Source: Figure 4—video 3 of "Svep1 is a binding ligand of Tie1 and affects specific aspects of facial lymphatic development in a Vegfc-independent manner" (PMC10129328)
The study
The authors image blood and lymphatic vessels in living zebrafish embryos carrying mutations in genes including svep1 (a secreted matrix protein) and tie1 (an endothelial receptor), to test what these genes do in vessel development.

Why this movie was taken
It is one of three overnight movies (sibling, svep1 mutant, tie1 mutant) used to follow parachordal lymphangioblasts (PLs), the precursors of the trunk lymphatic vessels, which reach the horizontal myoseptum at about 2 days post-fertilization (dpf). This one shows the trunk of a tie1 mutant embryo, anaesthetised with tricaine, embedded in agarose and kept at 28°C. flt4:mCitrine (apparently the green channel) marks lymphatic and venous endothelium; flt1:tdTomato (apparently red) marks mainly arterial endothelium, including arterial intersegmental vessels. The colour assignment and marker specificity are inferred from the reporters, not spelled out in the caption. Single panel, confocal time-lapse from 2.5 to 3.5 dpf; frame interval not given, and no clock or scale bar visible in the two frames supplied.

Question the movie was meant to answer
How do PLs behave in the trunk of a tie1 mutant over this day, and where are they relative to the arteries?

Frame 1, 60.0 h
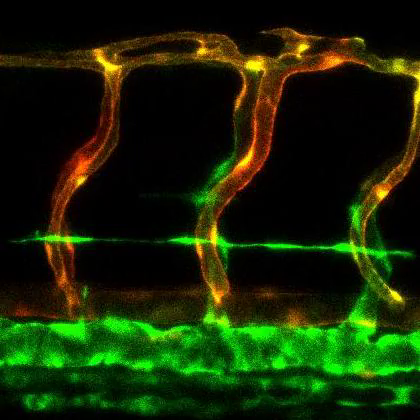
The trunk's blood vessels are largely in place, and the lymphatic precursors have already reached the horizontal myoseptum, the midline sheet dividing dorsal from ventral muscle. The strongly flt4-positive posterior cardinal vein lies beneath the dorsal aorta, whose flt1 signal is faint here; flt1-positive intersegmental vessels climb to the dorsal longitudinal vessel, with some flt4 signal too. Their ventral ends lie at the level of the aorta rather than the vein, so they are probably arterial.

In wild-type embryos, Vegfc drives Flt4-dependent sprouting from the vein. Some sprouts join intersegmental vessels and turn them into veins, while others supply PLs. PLs then leave the myoseptum, mostly along arterial intersegmental vessels and guided partly by chemokines [PMC9042226], to build the thoracic duct and the intersegmental and dorsal lymphatics. The experiment asks whether they manage this without Tie1, an endothelial receptor that may act with secreted Svep1.

In this mutant, venous sprouting has clearly occurred: flt4-rich strands rise from the vein at two intersegmental vessels, pass behind or in front of them, and reappear along their other side. They may be separate veins, perhaps of the opposite body side seen through the trunk. The PLs lie along the myoseptum as spindle-shaped bodies joined by thin processes, several where they cross intersegmental vessels. One beside the flt1-rich vessel bears a tiny dorsal spur, perhaps a filopodium, but none has clearly set out along an artery. At 2.5 dpf that is not yet evidence of a defect.

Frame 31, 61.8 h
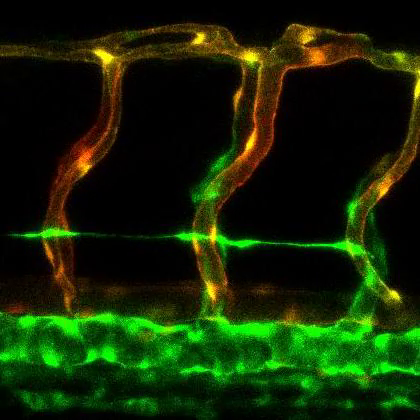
The PLs are still exploring and shuffling along the horizontal myoseptum rather than leaving it. The PL body between the two flt4-associated intersegmental vessels has slid along its thin connection until it nearly abuts the nearer one. The PL at the far vessel kept a process beyond it until about 61.2 h, then quickly pulled it back, leaving a blunt end. The dorsal spur on the PL beside the flt1-rich vessel lengthened briefly and was gone within about an hour, which supports a transient filopodium rather than a departing sprout. Actin-driven protrusion and motility therefore seem to work without Tie1, but no extension has yet become sustained migration along an artery.

Remodelling continues elsewhere. A small flt4-positive spike near the vein and a side process on the middle venous strand both disappear, and a pointed dorsal-vessel protrusion rounds into the vessel. The far venous strand brightens where it overlaps its intersegmental vessel, perhaps as a cell moves up, though a lumenal connection is not shown.

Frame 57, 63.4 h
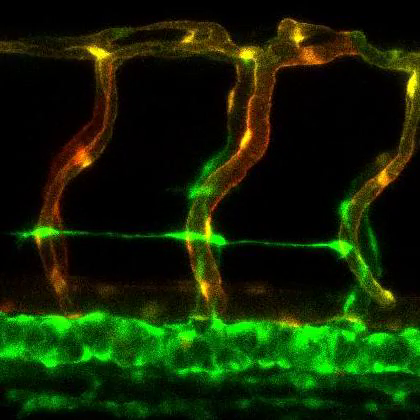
The PLs are condensing onto the intersegmental vessels while staying in the myoseptum. The PL body between the two flt4-associated vessels finishes its slide. It puts out a small ventral point around 62.6 h, then by about 63.1 h packs against the PL at the nearer vessel, leaving only a thin thread across the gap. That steady approach looks like directed movement, perhaps drawn by vessel-derived chemokine or pulled by the neighbouring cell; whether the two cells fuse or merely touch is unresolved.

The PL at the far vessel extends a blunt ventral stub beside it by 62.8 h, which has shortened by 63.4 h. The PL at the flt1-rich vessel becomes more compact. These PLs can therefore reach arteries and probe along them without Tie1, but still none has set off.

The base of the far venous strand narrows to a short bright segment above the vein, while the strand beside the vessel sharpens, suggesting cell rearrangement; disconnection cannot be concluded.

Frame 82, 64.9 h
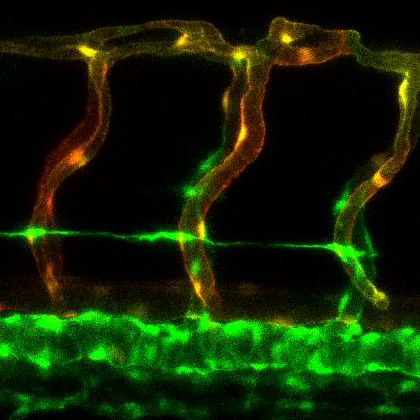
The PLs keep moving along the horizontal myoseptum, crossing intersegmental vessels rather than turning to follow them. At the middle vessel, the PL material that had packed against the far side shrinks to a taper, mostly between 63.6 and 64.1 h. Meanwhile the PL on the opposite side stretches into a long spindle toward the flt1-rich vessel. Signal rises on that side as it falls on the other, so the incoming cell may have passed across the vessel or merged its cytoplasm into its neighbour; cell boundaries are not resolved, but the earlier packing was not a stable stop.

The PL at the far vessel shifts onto it and, from about 63.8 h, pushes a new process beyond it. This is longest near 64.6 h and shorter again by 64.9 h, re-exploring the side abandoned at 61.2 h. At the flt1-rich vessel, the PL's outward process again runs straight out of view, perhaps toward another PL.

Protrusion and body movement thus persist without Tie1, but still no PL follows an artery. The venous connections remain unresolved.

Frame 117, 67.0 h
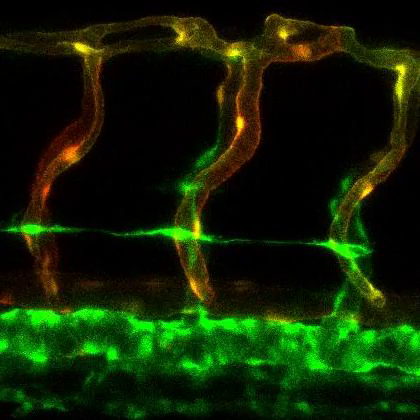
The PLs have settled back over the intersegmental vessels and still lie along the horizontal myoseptum. At the middle vessel, the long spindle slides inward, its tip shortening from about 65.4 h and its shaft drawing in by 66.7 h, so its thickest part now overlies the vessel. A small ventral point shows on this PL around 66.2–66.6 h but has shortened by 67.0 h, another probe that did not become a sprout. The PL at the flt1-rich vessel stays put and raises a second brief dorsal spur at 66.2–66.4 h. The link between these two PLs remains a thin thread, suggesting continuing contact, perhaps through protrusions.

The far PL broadens its process beyond the vessel into a short, forked fan that overlaps the flt4-positive strand there; whether they join is unresolved. Above it, compact flt4 signal on the vessel's other side stretches dorsally, clearly by 66.2 h. This probably reflects a flt4-positive cell elongating along a vessel, perhaps the parallel venous one, but it cannot be traced to the PL, so it is not evidence of PL departure.

Without Tie1, the PLs can still move and probe beside vessels, but exit from the myoseptum has not begun here.

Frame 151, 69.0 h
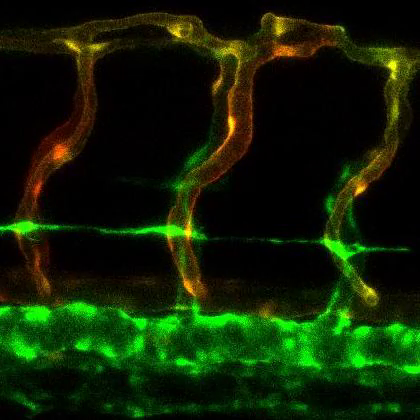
The far PL commits its protrusive activity to the horizontal myoseptum. Its forked fan resolves into one long, straight process running away from the vessel. This jumps outward between 68.0 and 68.2 h, reaches the edge of view, more than half an intersegmental spacing away, by 68.8 h, and has eased back a little by 69.0 h. Unlike the earlier probes, it persists for at least 40 minutes, perhaps helped by adhesion to the myoseptum or contact with another PL. The cell body remains on the vessel, so this is extension rather than departure.

The other two PL bodies stay over their vessels; the one at the flt1-rich vessel puts out short ventral spurs around 68.0 h. The thread between the middle and far PLs looks thinner and beaded, suggesting a weakening contact. Dorsal to this row, the flt4-positive cell behind the middle vessel sends faint processes from both its sides, parallel to the myoseptum. Its dim, level line suggests a PL in the opposite side's myoseptum, seen through the trunk, rather than a cell that has left this row.

The flt4 strand beside the far PL thins, while the strand below it now looks continuous with the vein, arguing against disconnection. Without Tie1, PLs can build long protrusions, but none here has yet migrated along an artery.

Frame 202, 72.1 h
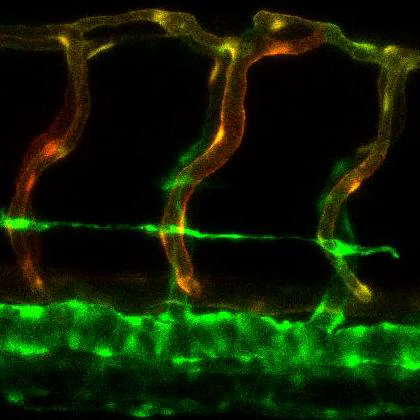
The middle PL rebuilds its bridge toward the far PL while both stay in the horizontal myoseptum. From about 70.0 h the middle PL pushes a thicker process past its vessel, as the far PL's side of the thread fades and shortens to a stub. A gap is visible around 71.0–71.5 h, but by 72.1 h a fine thread spans it again. This supports the weakening contact noted earlier, though a thread too thin to detect may have remained. The middle PL body flattens as the process grows, probably feeding its cytoplasm into it.

The far PL's long process loses about 40% of its length by 69.8 h, runs to the edge of view again from 70.8 h, then draws back and bends ventrally at its tip by 72.1 h. It is renewed repeatedly rather than anchored. The PL at the flt1-rich vessel drops a thin ventral filament at 69.2–69.8 h, then loses it.

The dim flt4-positive cell behind the middle vessel has withdrawn its lateral processes by about 71.6 h. In the dorsal longitudinal vessel, a flt1-positive cell beside the flt1-rich vessel slides along one limb of the loop as that limb thins, then swings down as an oblique spur by 72.1 h, suggesting endothelial rearrangement. The base of the far venous strand widens into bright walls around a darker centre, perhaps a lumen opening toward the vein. Without Tie1, PL protrusion and contact-making continue, but no PL has migrated along an artery.

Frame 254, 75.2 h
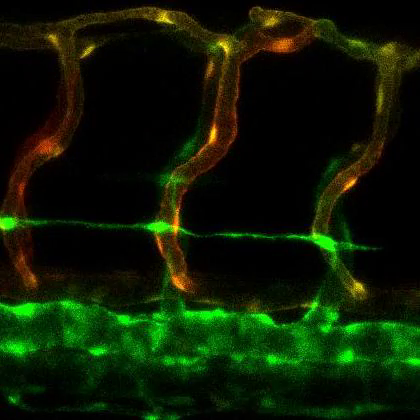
The PLs pull back into compact bodies on the intersegmental vessels and become linked by a continuous bridge, still within the horizontal myoseptum. The bridge between the middle and far PLs breaks up or thins below detection near the far vessel around 72.6 h, then spans the gap from about 73.1 h onward. The middle PL's thick process thins into this thread as its body rounds up at the vessel, suggesting that cytoplasm flows back while the contact holds.

The far PL first sits just beyond its vessel, then elongates toward it from 73.6 h and lies across it by 75.2 h. Its outward process curls at 72.4 h, re-extends straight to the edge of view by 73.1–73.4 h, then retracts steadily as the body comes back. Restored contact or adhesion to the vessel may pull the body back, though neither is tested. The dim flt4-positive cell behind the middle vessel again has faint processes on both sides, parallel to the myoseptum.

The far venous strand keeps its broad, bright-walled base, compatible with a lumen. Without Tie1, PLs remain motile and associate with vessels, yet by just past 3 dpf none has migrated along an artery here. In the sibling movie, assuming the same 24 h span, PLs are already climbing arteries by about 66 h and one has reached the dorsal vessel by about 75 h, so exit is delayed or failing in this mutant.

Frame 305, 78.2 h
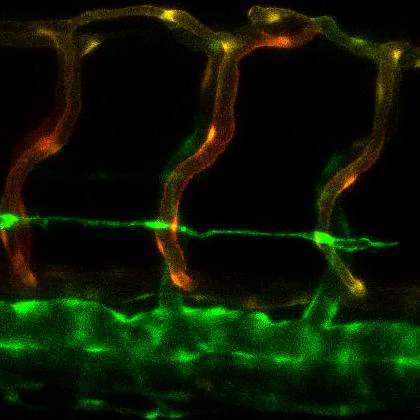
The far PL renews its outward search along the horizontal myoseptum while its body stays anchored on the intersegmental vessel. Its process is short and bent ventrally at 75.7 h, forks and re-extends by 76.2 h, and after another shortening around 77.2 h reaches beyond its 75.2 h length by 78.2 h. It now consists of two fine strands that meet or overlap near the tip, probably branched protrusions from one cell, though a second cell cannot be excluded. The body compacts as this happens.

The bridge between the middle and far PLs stays continuous throughout, so the restored contact now looks stable. Beside the flt1-rich vessel, that PL's link drops a thin ventral spur, longest at 77.2–77.5 h, when it spans about a fifth of an intersegmental spacing, and mostly withdrawn by 78.0 h.

A dim flt4-positive body leaves the middle vessel dorsal to this row from about 76.7 h and glides toward the flt1-rich vessel, level with the myoseptum, covering roughly 40% of the spacing by 78.2 h. It is probably a PL of the opposite side's myoseptum, showing whole-cell movement along the sheet rather than along a vessel.

The far venous strand straightens into two bright walls opening into the vein, strengthening the case for a lumen, though flow is not shown. Without Tie1, venous remodelling, PL protrusion and probably body movement continue, but these PLs still do not migrate along arteries.

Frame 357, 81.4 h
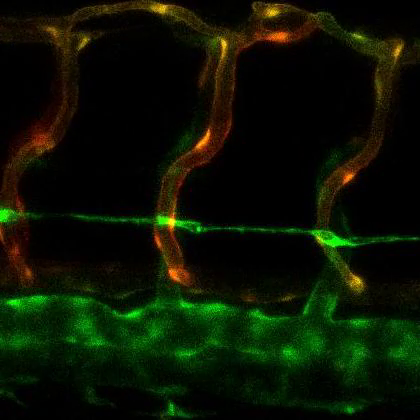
The far PL turns its outward search into a long span along the horizontal myoseptum. Its process lengthens quickly from 78.2 h, runs out of view by 79.0 h and stays extended. The two strands draw together into essentially one by about 80.3 h, favouring branches of a single PL, though a second cell is still possible. Such persistence suggests adhesion or contact with another PL beyond view. The body opens around a small dark centre at 79.8 h, then its brightest part shifts just past the vessel, perhaps pulled by the anchored process. The dark centre, visible again at 81.4 h, could be a gap between protrusions or a vacuole; it does not establish a lumen.

The middle PL moves across its vessel by about 80.3 h and builds a short, looped swelling on the far side. Its bridge to the far PL holds, while its link to the PL at the flt1-rich vessel fades near that cell by 81.4 h.

The dim flt4-positive body dorsal to this row completes its glide, nearing the flt1-rich vessel by about 79.8 h. It has crossed most of an intersegmental spacing in some three hours without turning dorsally or ventrally.

Without Tie1, these PLs still connect along the myoseptum, but none migrates along an artery.

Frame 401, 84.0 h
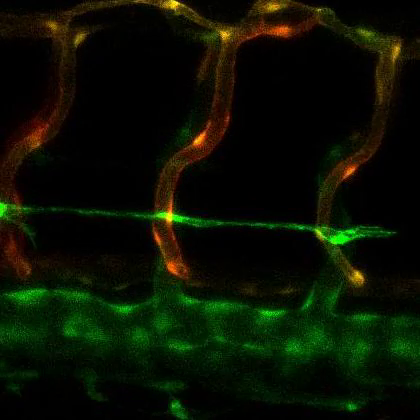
The far PL gives up its long reach along the horizontal myoseptum. Its process still runs out of view at 82.7 h, but its tip is back in view by 82.9 h, and by 84.0 h it has become a shorter fork, spanning about half an intersegmental spacing. Such a quick withdrawal weakens my earlier suggestion of stable anchorage or contact with another PL. The body stays just past the vessel, with its bridge to the middle PL intact.

The middle PL's looped swelling collapses into a smooth spindle by about 82.3 h, so it was probably a temporary protrusion. Its link to the PL at the flt1-rich vessel is visible again, so the earlier fading was not a lasting break.

That latter PL sends a thin ventral process beside its vessel from about 83.4 h, which lengthens until 84.0 h to about a quarter of the spacing. It may be a late probe along a likely artery, but the body has not followed. By 3.5 dpf, these tie1-mutant PLs have remained active and connected without visibly migrating along arteries, whereas in the sibling movie PLs have already climbed to the dorsal vessel. Whether this is arrest or long delay needs later stages.

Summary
In wild-type trunks, Vegfc–Flt4 signalling drives sprouting from the cardinal vein. Some sprouts turn intersegmental vessels venous; others form PLs, which leave the horizontal myoseptum mainly along arteries [PMC9042226]. In this tie1 mutant, flt4-positive strands and myoseptal PLs are already present at 60.0 h, so some venous sprouting and PL formation occurred.

The PLs then stay active in place. One slides against the middle vessel by 63.1 h, and PL material shifts to that vessel's other side by 64.9 h. Bodies settle over the vessels by 67.0 h. The far PL extends a long process by 68.8 h, rebuilds it repeatedly, makes a longer one by 79.0 h, then withdraws it from 82.9 h. The bridge between the middle and far PLs is lost or thins below detection around 71 h and again near 72.6 h, then stays continuous from about 73.1 h. Dorsal to this row, a dim flt4-positive body, probably a PL of the opposite side, glides along a line parallel to the myoseptum at 76.7–79.8 h. No PL body in the row leaves the myoseptum. Meanwhile, the far venous strand develops bright walls around a dark centre from about 72 h, consistent with a lumen.

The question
The visible PLs remain in the horizontal myoseptum for the whole day. They sit on or beside intersegmental vessels at 60.0, 69.0, 78.2 and 84.0 h and extend mainly along the myoseptum. Brief dorsal or ventral probes appear, notably beside the flt1-rich vessel at 60.2, 66.4, 69.5, 77.2 and 84.0 h, but no cell body follows a vessel. All three near vessels keep flt1-positive ventral ends at the level of the aorta, while the flt4 strands cross them and run on separately, so the PLs probably do touch arteries. In the sibling, assuming the same 24 h span, PLs climb arteries by about 66 h and one reaches the dorsal vessel by about 75 h; in the svep1 mutant they also stay in the myoseptum, one moving along it to a neighbouring vessel. Failure to exit therefore fits a requirement for Tie1, shared with Svep1. One embryo per genotype cannot separate arrest from long delay; later stages and more embryos are needed.

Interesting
1. The PLs touch vessels and make long protrusions, yet their bodies do not follow. Tie1 may therefore support guidance or sustained migration along arteries more than motility itself (tentative); mammalian lymphatic endothelial cells also migrate toward or on Svep1 in a Tie1-dependent way [PMC10281526]. Following the late ventral process at 84.0 h beyond 3.5 dpf, comparing protrusion direction with siblings, and restoring Tie1 in single PLs would test this.

2. The dim flt4-positive body crosses most of an intersegmental spacing in about three hours. If it is an opposite-side PL, whole-cell movement along the myoseptum survives without Tie1, and the missing step is turning onto an artery. Confidence is moderate, because depth is not shown. Full stacks of both sides would test it. The vein's fading is not a comparable clue: flt4 there falls to about 40% by 84.0 h, but flt1 and flt4 in the dorsal vessel fall equally, so general signal loss explains it.

3. One limb of the dorsal longitudinal vessel's loop, between the flt1-rich and middle vessels, thins from about 69 h. A flt1-positive cell slides along it at 69.8–71.6 h and is left as an oblique spur from about 72 h. The dorsal vessel starts as a pair that joins into a plexus [PMC8977097], so this could be pruning, perhaps after reduced flow, or one side leaving the imaged depth; confidence is low. Full-depth stacks with labelled blood cells and sibling comparison would decide.

